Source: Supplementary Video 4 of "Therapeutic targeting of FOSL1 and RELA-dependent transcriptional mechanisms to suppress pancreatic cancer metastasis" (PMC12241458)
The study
The authors use patient single-cell data, cultured human pancreatic ductal adenocarcinoma (PDAC) cells and mice to study how inflammatory signalling (TNFα, acting through NF-κB) and growth factor signalling (EGF, acting through MAPK) relate to tumour cell behaviour.

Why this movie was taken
It belongs to a single-cell tracking assay in which AsPC-1 cells were given vehicle, EGF, TNFα or both; this file is the combined EGF and TNFα treatment. Single panel: bright objects on a dark background, with coloured outlines around detected objects and coloured lines for the paths drawn by custom automated tracking software. The colours seem to tell tracks apart rather than report a marker. The text available does not say what label makes the objects bright, or whether it marks nuclei or whole cells. The assay is described as 10x magnification, one image every 15 min over 48 h; the file has 130 frames, fewer than that would give, so its exact time span is unsure. No clock or scale bar is visible in the first and last frames.

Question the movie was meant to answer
How do individual AsPC-1 cells move over time under combined EGF and TNFα treatment?

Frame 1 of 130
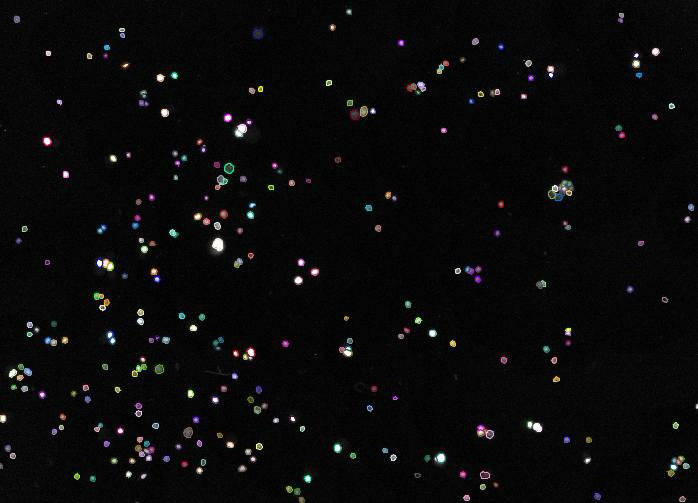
The system is AsPC-1, a human PDAC line known from other work to come from ascites and to carry mutant KRAS, so its MAPK pathway already has basal drive. EGF binding to EGFR can raise ERK activity further, promoting protrusion, adhesion turnover and division. TNFα binding to TNFR1 activates IKK and releases NF-κB to the nucleus, where it switches on inflammatory, survival and matrix-remodelling genes; it can also trigger death when survival signalling fails. The movie probes how single cells move when both inputs arrive together, but it reports position, not pathway activity.

At the start, the cells sit at low density, mostly as singles, pairs and small groups, with a denser population on one side and a few tight clusters elsewhere. Most cells therefore have free substrate around them, while clustered cells are probably held by cell–cell adhesion, or simply settled together at seeding. Nearly all the labelled bodies are compact and round, with no visible protrusions. That could mean cells not yet spread, or a label confined to nuclei. Their brightness varies widely, which may reflect label uptake or expression, rounded or dying cells, or overlap. No paths have accumulated, so this is the positional baseline and motility cannot yet be judged.

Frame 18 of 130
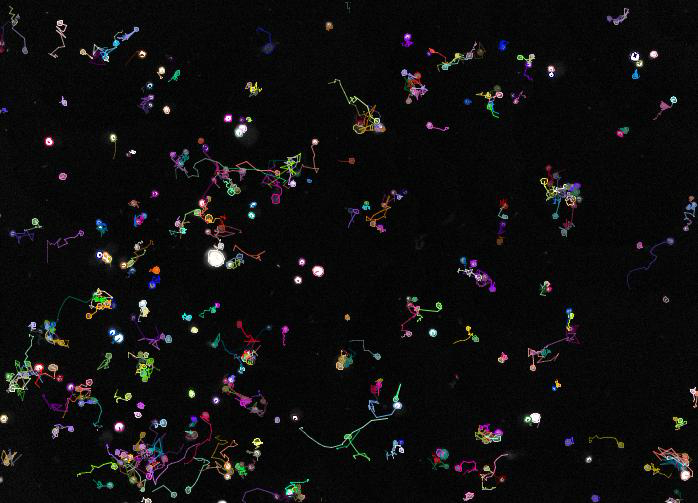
The AsPC-1 cells are already migrating, but very unevenly. Dimmer cells have drawn paths many body-widths long, while many of the brightest, including a well-separated trio near the centre, have hardly left their starting points. The stationary cells lie among the movers and headings differ between neighbours, so stage drift or bulk flow cannot explain the motion. The bright, still cells may be rounded, poorly attached or dying; the label cannot tell which. One very large, bright body left of centre stays put while its bright area more than doubles, as a swelling, dying cell or a growing aggregate would; a change of focus could look similar.

Most movers zigzag and double back, as expected if protrusions form and collapse without a stable front. A few, such as those along the lower edge, keep a heading for several frames. In small groups, paths tangle around the same spot, suggesting adhesion-confined jostling, although identity swaps between touching cells could add false steps, as could the longest straight jumps.

Paths appear within the first few frames, so there is no long lag. EGFR–ERK signalling could drive such early movement, but so could basal KRAS activity, because silencing mutant KRAS in other work made AsPC-1 cells less motile (PMC3065271); ligand timing is unknown.

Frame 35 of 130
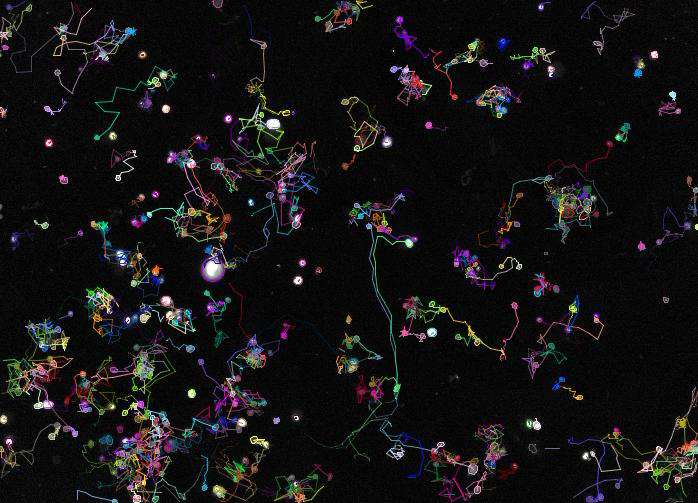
The AsPC-1 cells keep exploring their free substrate, and the longest run shows that a moving cell can take a bright body along. Below the centre, a dim cell leads with a bright, round body held at its rear, and the two travel more than twenty body-widths almost straight up to a small group in about 12 frames before turning sideways beside it. The dim cell probably supplies the stable front, with Rac-driven actin ahead and contractility behind, and the bright body is probably towed through an adhesion. Both outlines stay distinct throughout the run, so this is two bodies and not one detected twice. At the group, the dim cell's track passes to the bright body, a plain case of an identity swap.

From the right-hand cluster, one track heads outward to the upper right, suggesting that adhesion there is loose enough for escape. Other cells remain entangled, and no shared heading emerges, arguing against a field-wide gradient.

In the stationary central trio, one body dims and shrinks in place to a small remnant over about eight frames. Defocus would spread it instead, so label loss with breakdown of the cell is likelier; TNFα-induced death is possible, but nothing here reports the cause.

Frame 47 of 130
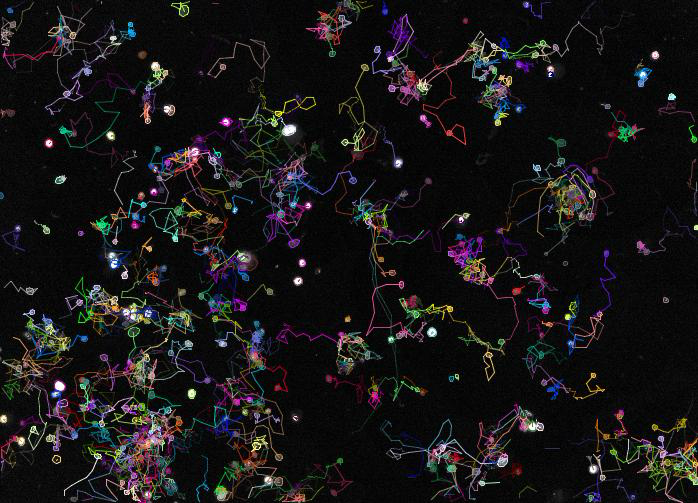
The AsPC-1 cells now exchange between groups as well as jostle inside them, so adhesion seems loose enough to be reversible. One cell left of centre crosses open substrate and stops beside a small group, while a cell on the right leaves its neighbours and runs almost straight upward. Cells also fan out from the right-hand cluster in several directions, consistent with protrusions being favoured on free edges. EGFR–ERK could drive adhesion turnover and NF-κB could support matrix remodelling, but the movie tests neither. The long upward path noted earlier has faded, so trails show recent movement, not total distance.

The very large, bright body left of centre resolves within a frame or two into a broad, dimmed disc and a compact bright body against it. The disc keeps fading over about ten frames, while the compact body stays bright and then moves off in the last few frames. A swollen cell or aggregate that ruptured and leaked would fit, with a second cell or a condensed remnant left behind, but so would a large body lifting out of focus and uncovering another. It does not establish TNFα killing. Two of the central trio remain bright and immobile.

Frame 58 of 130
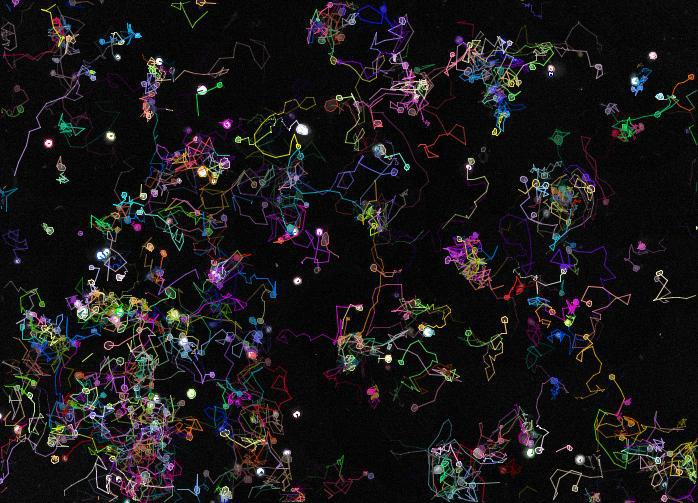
The AsPC-1 cells keep migrating without a shared heading, but neighbours now seem to shape their routes. At the compact right-hand cluster, several tracks curve around the perimeter in the same sense, and one cell goes about half way round in roughly 14 frames, so my earlier picture of cells fanning outward was incomplete. Cells probably crawl along the free edge while cell–cell adhesions hold them to the group; rotation of the whole cluster, or identity swaps, could look similar. Elsewhere, one cell at the upper left makes a fairly straight run across open substrate toward the field edge.

A bright body can be set in motion by a passing cell. A dim, broad cell comes down to the central trio, and within a frame of its arrival one of the two remaining bright bodies leaves a site it had held since the start. The two then move and turn together, side by side. The third, a few body-widths away, is not touched and does not move. Adhesion to a crawling cell explains this better than the bright body recovering its own motility, although timing alone does not prove pulling.

Left of centre, the compact bright body from the faded sphere shuffles among dim cells close to where the sphere lay, at times with a soft halo. Neither event identifies EGF or TNFα signalling as the cause.

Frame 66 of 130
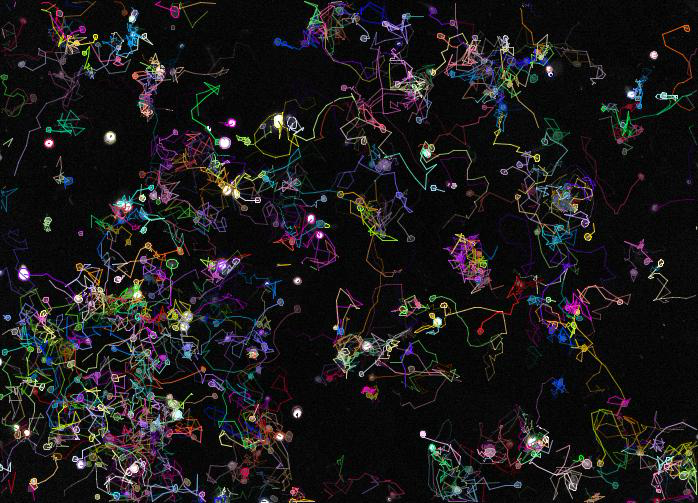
The AsPC-1 cells keep switching between holding still and moving, and their bright, round bodies now show both modes clearly. On the left, one pair sits side by side for about half the interval, draws into a single elongated outline as a dimmer body appears against it, then travels upward several body-widths in a few frames and stops at a small group. Nearby, a bright body with a smaller bright companion leaves the edge of a crowded group and moves steadily outward toward the field edge.

Brightness is therefore a poor guide to displacement, but displacement is a poor guide to a bright body's own motility: the pair's start coincides with contact, as at the central trio, so it may be carried. The outward exit could be sustained front–rear polarity or towing by its companion. Rounded cells that are poorly attached could also roll or drift, but isolated bright cells stay fixed, so a uniform current is unlikely.

The compact clusters right of centre persist despite local jostling. Cells elsewhere still lack a common heading, so any EGF or TNFα effect here is not directional at field scale.

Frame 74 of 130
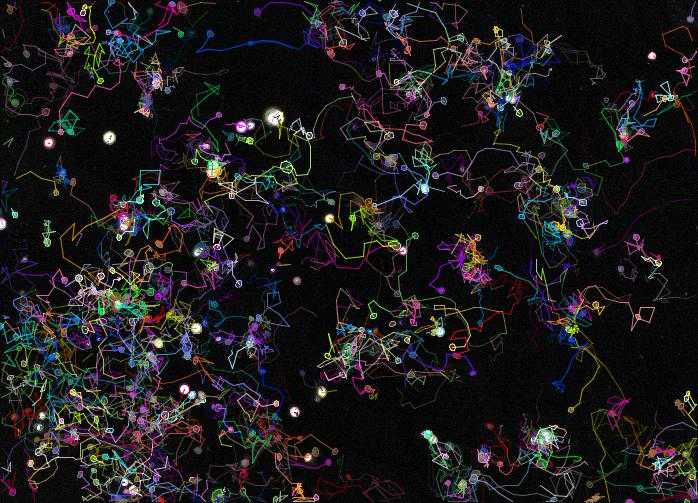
The AsPC-1 cells continue to detach and disperse, even from groups that had looked tightly held. One cell leaves the compact cluster right of centre by its lower side and stops a few body-widths out, while most members go on jostling. From the top group, another runs almost straight leftward across bare substrate, then slows and turns. Uneven polarity and reversible adhesion would explain this; combined EGF and TNFα could favour both, but nothing here isolates their effect.

A bright pair near the centre separates because one member acquires a partner: a dim cell lies against it in almost every frame as the two travel rightward, while the other stays near the old site. This repeats the pattern of bright bodies moving with dim, crawling cells. The bright body seen leaving the crowded left group reaches the field edge. Two isolated bright bodies at the upper left remain fixed.

The last immobile member of the central trio starts to dim where it sits, keeping its size. Label loss, perhaps from a dying cell, fits better than defocus, which would spread it. Above the dense left population, by contrast, a bright body moves off its group and comes to look broad and dim with a compact bright spot against it, so there overlap or focus change remains open.

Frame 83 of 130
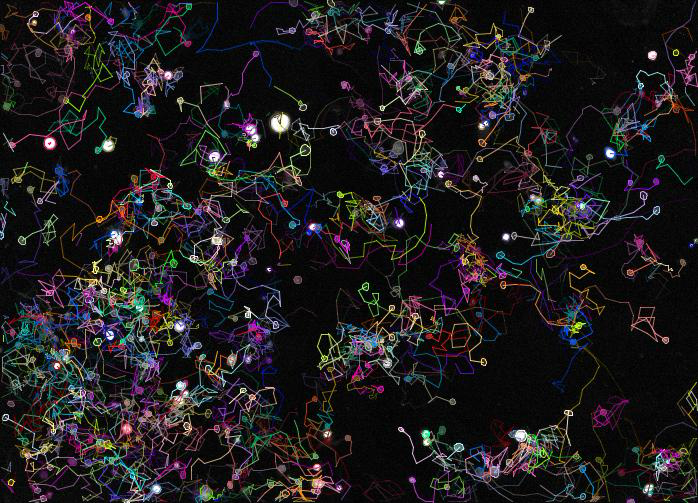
The AsPC-1 cells show no clear slowing past mid-movie, so whatever drives them lasts. In other epithelial cells, EGFR is internalised after ligand binding and early ERK activity declines; mutant KRAS, residual EGF or NF-κB-induced genes could sustain movement here, but the frames cannot separate these.

Cells still leave groups in opposing directions. From the right-hand cluster, two cells run outward on nearly parallel paths, while a bright body moves off the opposite side. This fits protrusion on free edges better than a shared gradient.

Below the centre, a bright, isolated body stays put until a dim cell comes alongside, then is carried down toward the lower group within two or three frames; its bright neighbour has already left its own site beside another dim cell. At the upper left, a dim cell ends its run against one of the two fixed bodies, which has so far only trembled. The last of the central trio goes on fading without shifting. Contact with a crawling cell thus separates the bright bodies that move from those that do not, as expected if they are passengers. In the bottom group, bundled back-and-forth strokes probably reflect identity swaps, not fast migration.

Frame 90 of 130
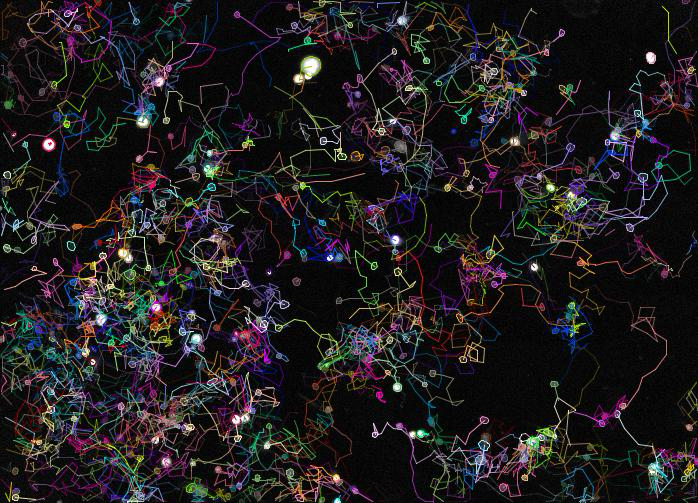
AsPC-1 cells are now forming contacts as well as breaking them, and a new assembly moves as a unit. Near the upper centre, two small bright bodies close on a very large, bright one within a few frames. By the middle of the interval they sit against it, and all three shift up and outward together. E-cadherin-type adhesion could couple them, with one or more cells pulling. A loosely attached aggregate that rolls or drifts would look similar, and its round outline shows no front.

One of the two upper-left bodies I called fixed now crosses to the neighbouring group and stops there, and it does so with a dim cell pressed against it in every frame. The dim cell had reached it just before the move and stays on its trailing side, so it probably pushes or drags the bright body along as it crawls. The other upper-left body has no such lasting partner and stays put. Their differing behaviour again argues against uniform flow, and suggests that the immobile state ends when a neighbour arrives.

On the right, a cell makes a sustained run down across bare substrate to a small group, consistent with stable polarity until contact. The persistent clusters still jostle without a common heading, so their adhesion is not simply dissolving.

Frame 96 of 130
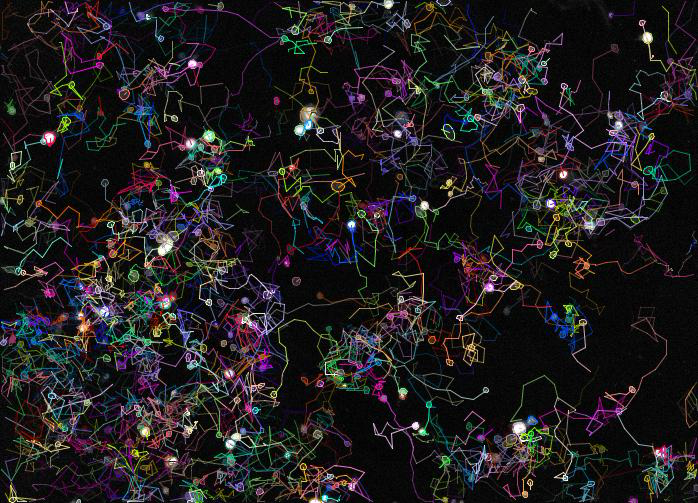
The assembly of small bright AsPC-1 cells on the large body still moves as a unit, but its direction has reversed: it now shifts steadily downward, with the small cells on its leading side. They could be pulling it through cadherin-type contacts, though an aggregate rolling freely would also fit. The large body dims from about mid-interval while the small ones stay bright. Cell death is possible, but so is the body lifting out of focus.

Elsewhere, the moving bright bodies have dim company. Two near the centre move upward, opposite to the assembly, each with a dim cell against it; one seems to pass from one dim partner to another part-way and then runs on faster. Another leaves the group where the upper-left mover had settled, and moves in short steps, dim cells beside it, down to a further bright body. A third crosses from open substrate into the compact cluster right of centre. The remaining upper-left body, without a lasting partner, scarcely moves. Transport by crawling neighbours explains these separate headings better than a uniform current or each bright body having its own front; the movie cannot assign any of it to EGF or TNFα.

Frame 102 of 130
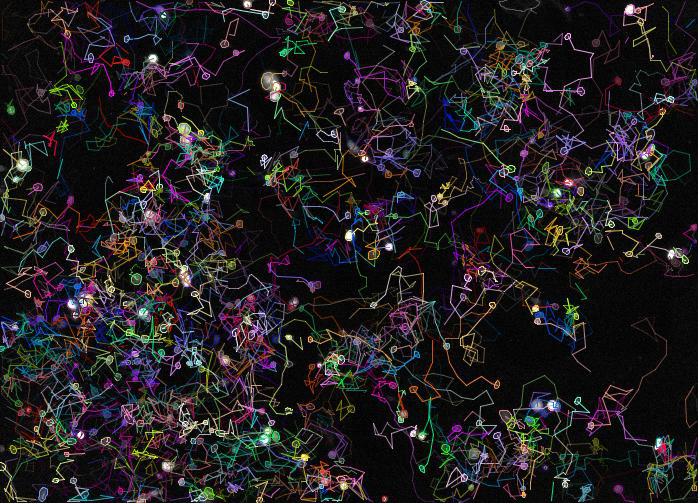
Bright AsPC-1 bodies keep travelling with dim partners rather than joining one another. Near the centre, one crosses open substrate with a dim, broad cell beside it in every frame and passes below another bright body, never nearer than about four body-widths. The second also has dim cells against it, and each follows its own partner. So this is a near pass, not a contact that fails to mature, and the bond that does hold is the one between bright body and dim cell. At the top of the lower group, two bright bodies, one broader and dimmer, turn about each other while staying close.

The large body and its small partners reverse again, rising and shifting outward, with the small cells now underneath and behind. That weakens my idea that they pull it from the front; pushing, rolling or drift now fit better.

The remaining upper-left body wavers, then shifts down and outward in the last two frames, so its stillness was also temporary. On the right, a bright body from the cluster edge runs outward across bare substrate with dim bodies alongside, in steps of several body-widths. That is fast for crawling, so loose drift may add to it. These opposing headings argue against uniform flow and link to neither EGF nor TNFα.

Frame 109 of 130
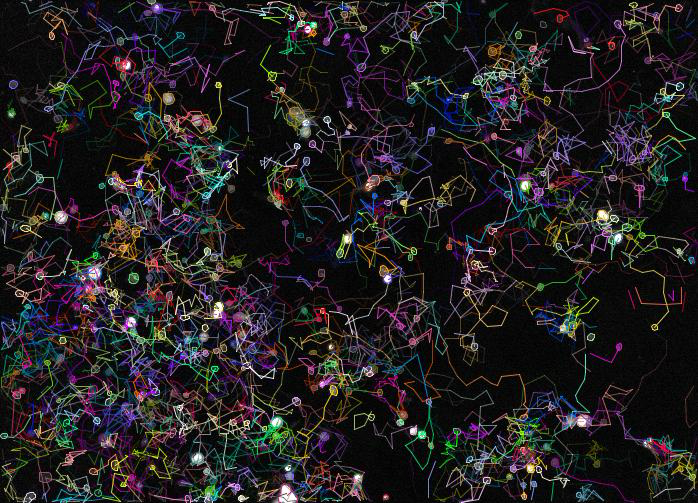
Bright AsPC-1 bodies keep passing close to one another and parting. The two near the centre draw to within about three body-widths by mid-interval, then lie well apart, each still beside its own dim cell. The partner of the right-hand one appears to be the same dim cell as before, so this bond outlasts any bright–bright encounter here. A pair on the upper-left group also separates. By contrast, the two turning about each other on the lower group stay close and shift outward together, with small dim cells between and beside them; stronger adhesion or shared carriers could explain that, but neither is shown.

The large body and its partners reverse yet again, moving down and inward with the small cells ahead. Such repeated reversals favour a loosely held aggregate that rolls, drifts or is shifted by changing neighbours over one with a stable front.

The bright body near the right edge wanders over bare substrate with dim company, then turns back; the bright body that appears toward the cluster as it leaves the open substrate is one step away and is probably the same one. Its outward run was therefore an excursion, not persistent polarity. The upper-left body travels inward quickly, a dim cell on its leading side at first, then slows.

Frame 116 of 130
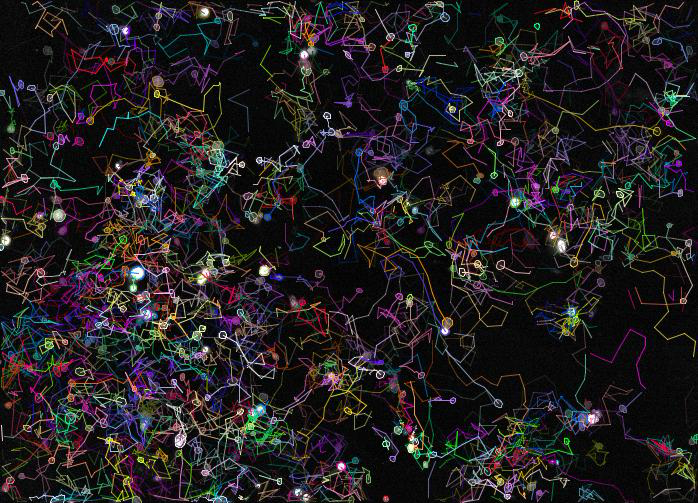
The AsPC-1 cells are still dispersing late in the movie, and the two bright bodies near the centre now part decisively. One runs down into open substrate, covering several body-widths with its long-standing dim partner beside it in every frame, so a persistent crawling cell carrying a bright one fits well. The other leaves its dim companion behind, moves up and outward, then turns down toward the crowded left population; no new partner is clear, so drift, or a cell hidden beneath it, remains possible.

Other bonds also hold during movement: two bright cells from the right-hand cluster shift toward the centre together, drawing nearly side by side. In the left population, a large bright body advances inward along the group while a bright body near the left edge barely moves, again speaking against uniform flow.

The travelling assembly reverses once more and comes apart as it does so. Its two compact bright members go up first toward the top group, and broad, dim bodies trail below them. The compact members may now have their own carriers, or may simply drift. Carrying and drift both inflate apparent motility, so bright-body speeds cannot simply be credited to EGF or TNFα.

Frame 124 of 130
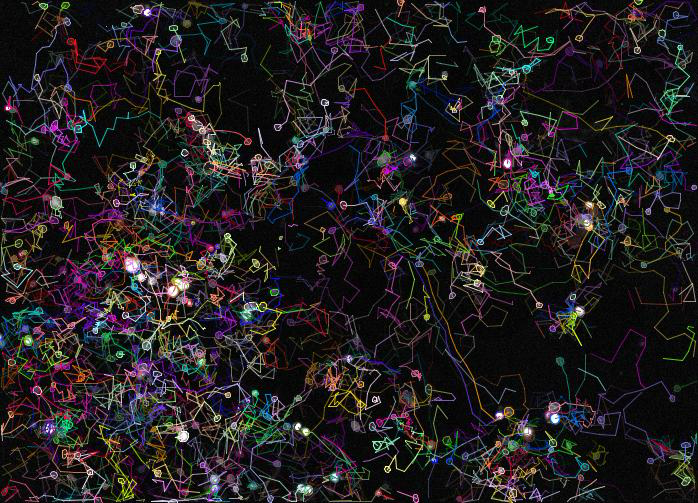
Bright AsPC-1 bodies now converge on one group without actually meeting. At the lower right-hand group, one from the separated central pair arrives steadily across bare substrate, another climbs quickly from near the lower field edge, and a third shifts inward along the group, ending about four to five body-widths from each other. The first keeps a distinct dim cell at its side for the whole descent, which accounts for its doubled path: two cells, probably a polarised crawler and its passenger. The second also has dim cells against it as it climbs. Separate carriers heading for the same group, or chance, would explain the convergence without any attraction between bright bodies.

In the left population, several bright bodies crowd together by mid-interval, then split into two small sets, so adhesion there remains reversible. A dimmer body nearby hardly moves.

The right-hand pair reverses upward and outward, staying close, while the compact members of the former assembly rise and are lost at the top edge. Reversals without a stable front still allow passive displacement; nothing here identifies EGF or TNFα as the driver.

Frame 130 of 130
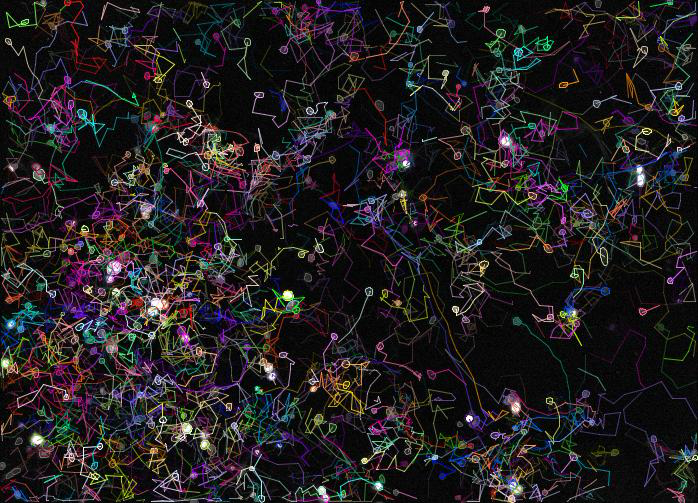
The AsPC-1 cells end the movie still moving and still exchanging neighbours. The gathering on the lower right-hand group proves brief: one bright body moves outward along the group's edge, another outward and slightly upward behind it, and the third down into the group. They had never touched, so this is dispersal after a close pass and not a failed contact.

Some bonds survive travel. A bright pair climbs several body-widths from the lower group, while the right-hand pair moves outward and upward, ending closely apposed. In the left population, a bright body moves steadily toward and past the group's free edge in the last few frames, with dim cells against it at the end, while the two bright sets nearby shift little, so uniform flow remains unlikely.

Overall, cells stay motile to the end with no common heading, and many bright bodies have moved only in the company of dimmer crawling cells. Persistent ERK and NF-κB signalling could support the crawling, but no pathway is reported. Passengers, loose bodies and identity swaps may all inflate speeds, so no effect can be assigned to EGF plus TNFα from this movie alone.

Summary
AsPC-1 cells move by coupling actin protrusion to adhesion turnover. From other work, mutant KRAS gives basal drive, and silencing it in PDAC cells lowers motility and raises E-cadherin (PMC3065271). EGF can raise ERK activity and TNFα activates NF-κB; none of these is reported here. The frame interval is unsure, since the other AsPC-1 movies have 97 frames and this one 130, so frame numbers are used as time.

Cells start sparse and compact (frame 1). By frame 18, many dimmer cells have travelled far while many bright, round bodies hold still. By frames 35–58, cells cross between groups, and around the compact right-hand cluster several follow its perimeter in the same sense. Movement continues without obvious slowing to frame 130, when paths cover much of the formerly bare substrate. Bright bodies that start to move usually do so beside a dimmer cell (frames 18–31, 51–58, 66–90, 98–124). Autonomous crawling by dim cells, with bright bodies often carried as passengers, fits best; loose bodies and tracking errors add to the apparent movement.

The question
Under combined EGF and TNFα, most AsPC-1 cells move individually and irregularly: they zigzag, double back and jostle near groups, with occasional straighter runs across bare substrate. They share no common heading, and speeds differ greatly between neighbours. Movement starts within the first few frames and lasts to the end. Frames 18, 35, 58, 83 and 130 show this best.

The movie answers the question partly. In the vehicle movie, cells mostly stay in compact, growing groups with short paths; EGF alone gives some dispersal, and TNFα alone gives long, scattered paths much like those here. Combined treatment therefore looks more dispersive than vehicle, but not clearly more than TNFα alone. This field starts about three times denser, with more chances for identity swaps; there is one movie per condition, the frame interval may differ, and trails fade, so the comparison is only qualitative. Body numbers rise clearly in the other movies, so division probably also fills the field here, but overlapping trails make the count unreliable.

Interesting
1. Dim cells appear to carry bright bodies. Bright bodies shift by more than half a body-width in about half of frames when another body lies within two body-widths, but in only about 6% when none lies within three. Examples are the central trio (frame 52), the upper-left body (frames 83–90) and one apparent partnership lasting over 20 frames (98–124). The bright bodies may be dying or rounded cells held by adhesion. Confidence: high for joint movement, moderate for carrying, low for what the bright bodies are. Test with a viability dye, phase contrast and a two-colour mixture of cells.

2. Some bright bodies seem to break down. One of the central trio shrinks and fades (frames 24–32), another fades in place (from frame 69), and a very large body swells until about frame 25, then dims beside a compact body (from frame 36). Confidence: moderate for loss of signal from the trio, low for death or a TNFα cause. Test with a membrane-integrity dye, caspase reporter and z-stacks in all four treatments.

3. Tracks curve around the compact right-hand cluster (frames 42–58). Cells may crawl along its free edge, or the cluster may rotate. Confidence: low to moderate, because identity swaps could mimic it. Test with sparse mosaic nuclear labelling, faster confocal imaging and Rac or myosin inhibition.

